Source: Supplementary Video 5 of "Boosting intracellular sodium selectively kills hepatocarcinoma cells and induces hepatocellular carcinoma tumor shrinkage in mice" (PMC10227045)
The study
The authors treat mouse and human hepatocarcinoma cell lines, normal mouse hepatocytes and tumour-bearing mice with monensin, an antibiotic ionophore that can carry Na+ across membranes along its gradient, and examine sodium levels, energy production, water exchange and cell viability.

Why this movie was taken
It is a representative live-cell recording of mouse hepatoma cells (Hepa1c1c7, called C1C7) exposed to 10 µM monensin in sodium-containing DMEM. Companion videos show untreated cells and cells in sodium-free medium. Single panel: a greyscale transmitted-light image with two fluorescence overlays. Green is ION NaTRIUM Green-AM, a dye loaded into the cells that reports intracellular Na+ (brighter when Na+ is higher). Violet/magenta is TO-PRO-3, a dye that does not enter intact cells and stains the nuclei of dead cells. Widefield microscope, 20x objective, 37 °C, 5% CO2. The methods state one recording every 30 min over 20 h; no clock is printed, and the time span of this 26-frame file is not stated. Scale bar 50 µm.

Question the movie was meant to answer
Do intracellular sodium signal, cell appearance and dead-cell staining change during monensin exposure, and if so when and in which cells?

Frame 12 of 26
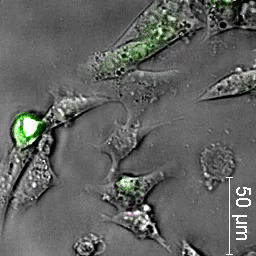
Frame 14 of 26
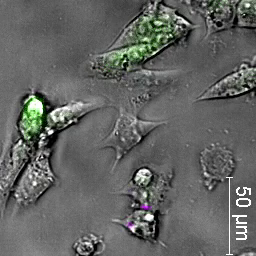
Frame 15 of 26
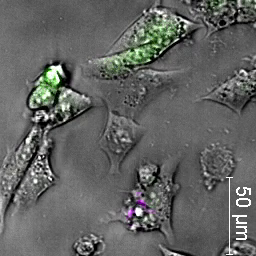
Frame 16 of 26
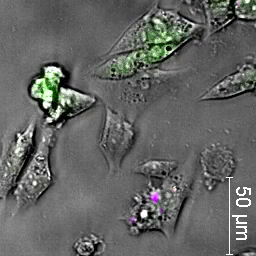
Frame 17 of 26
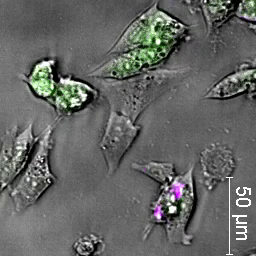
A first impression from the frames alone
Compact, non-nuclear TO-PRO-3 patches enlarge on or in a cell that still spreads and sends out processes. Seen: a faint streak (frame 12) becomes compact patches (frame 14), several streaks (15), one main patch (16) and two larger patches (17-18). Meanwhile the associated cell keeps taut edges and long processes and broadens its base at frame 18. No nucleus-shaped stain appears. Inference: the cell may be a non-professional phagocyte handling DNA-containing remains, debris may lie on top, or there may be limited dye entry into one compartment. The background treats this dye as a simple marker of dead nuclei, which does not explain the pattern.

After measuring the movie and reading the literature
Dead-cell dye forms patches in still-spread cells
In two recordings of liver cancer cells given the sodium carrier monensin, a dye meant for dead nuclei also collects in compact patches in cells that are still attached and spread, and in the few cells where the nucleus can be made out the patch mostly lies beside it; what the patches are was not tested.

The tests that would settle this are missing: optical sections with nuclear and organelle markers, DNase, an uptake block, and raw channels. What follows is what two-dimensional, display-scaled movies can show.

TO-PRO-3 is used here to mark nuclei of dead cells. At one site the first reader saw compact, non-nuclear patches on a cell that still spread. The patches are real: magenta pixels are absent in frames 8-11, then rise from 103 in frame 14 to 276 in 17, while a blank region stays at zero. The joined lamella keeps taut edges and processes through frame 18, by eye; an automatic outline failed. Against a live-cell reading, the body rounds up in frames 20-21 with a broad magenta mass. This site alone cannot separate a dying cell, a cell carrying remains, or two overlapping bodies.

Video 2, the same treatment, shows similar patches across its field: 16 in the first frame, 191 in the third, 81 in the last. The three comparison movies never exceed 23 and end at zero. Scaling and replicate number (one field each) limit that contrast. Of 24 patches drawn at random, about 16 lie in attached or spread cells, 6 in or against rounded, retracted or bright bodies, 1 on a black particle, and 1 is unclear. Only 2 of 24 show a clear nucleus with the patch beside it; 1 may be nuclear; the rest cannot be placed. One picked cell shows a crescent of stain around an unstained nucleus.

Four picked cells lose their patch while still attached, but one picked group keeps its patches. Over 97 patches, 28% still have magenta nearby at frame 7, against 13% by chance. The green signal also falls throughout, and cells move, so bleaching, focus or migration could explain part of this. I do not claim reversibility.

The best reading, at about 40%, is signal in a cytoplasmic body. Monensin enlarges endosomes and vesiculates the Golgi in other cells, but the compartment is inferred, and monensin reduces acid trapping of some drugs. Engulfed remains and the cell's own dying nucleus remain open, especially at the Video 5 site; phagocytosis of necrotic cells by ordinary cells is known.

The paper prints this site in Fig. 1c and labels it cell death at 120 minutes. The passages retrieved do not discuss patches outside nuclei. Other dyes are reported to mislabel living cells (abstracts), so this would be a new case of a known kind. It does not touch the paper's separate viability and ATP assays.

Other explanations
(1) Engulfed or adherent DNA-containing remains (about 25% overall; about 35% at the Video 5 site). For: a bright green body at this site rounds, blebs and becomes granular in frames 2-11 before patches appear; non-professional phagocytosis of necrotic cells is documented (PMC6695441). Against: no engulfment step seen in Video 2 frames viewed; many patches appear between frames 1 and 2.
(2) The cell's own dying, fragmented or partly stained nucleus (about 20% overall; about 35% at the Video 5 site). For: that site ends rounded and broadly stained in frames 20-21; 1 of 24 sampled Video 2 patches may overlie a nucleus and most cannot be placed. Against: 2 of 24 sampled, and 1 picked cell, show a nucleus without stain beside the patch.
(3) Dye aggregates, far-red autofluorescence or display thresholding (about 15%). For: 1 of 24 sampled patches is on a black particle; contrast is thresholded and raw channels are unavailable; movies may be scaled differently. Against: nearly all sampled patches lie within cell outlines. Methods state single-dye and no-dye controls, but none is shown in what I opened.
(4) Entry through pannexin/P2X7-type pores: expected to stain the nucleus; not tested.

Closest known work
Nearest opened: PMC8635980. Acute nigericin or monensin gives enlarged endosomes and Golgi vesiculation in HeLa with minimal harm. Same ionophore and organelle effect; no dead-cell dye. Left as new here: only the observation of TO-PRO-3 patches in attached cells in 2 monensin + Na+ movies.
PMC6361972 (opened): monensin swells Golgi into perinuclear vesicles in cancer cells; no such dye pattern in the passages read.
PMC6695441 (opened): normal tissue cells engulf necrotic cells, citing the same for cancer cells; supports rival 1.
PMC4628094 (opened): monensin lowers lysosomal trapping of two basic drugs in macrophages; goes against simple acid trapping of a cationic dye.
PMC3167804 (abstract only): trypan blue enters viable cells through toxin pores; different dye and route.
PMC6482146 (abstract only): propidium iodide on extracellular nucleic acid mislabels living bacteria; same kind of error.
10 searches found no paper on this TO-PRO-3 pattern with monensin; that is a limited search.

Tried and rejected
Automatic outline of the patched cell: masks merged, so no spreading measure. Template matching of the main movie into the four wide fields: 0.11-0.24, but the positive control scored only 0.22, so uninformative. Colour noise: rejected (blank region 0). Persistence of 97 patches: does not separate dye loss from migration, bleaching or focus, so it is not used as proof of reversibility. Channel misregistration: not measured. Blind scoring of patch position: not done. Simple acid trapping of the dye: disfavoured by a check.

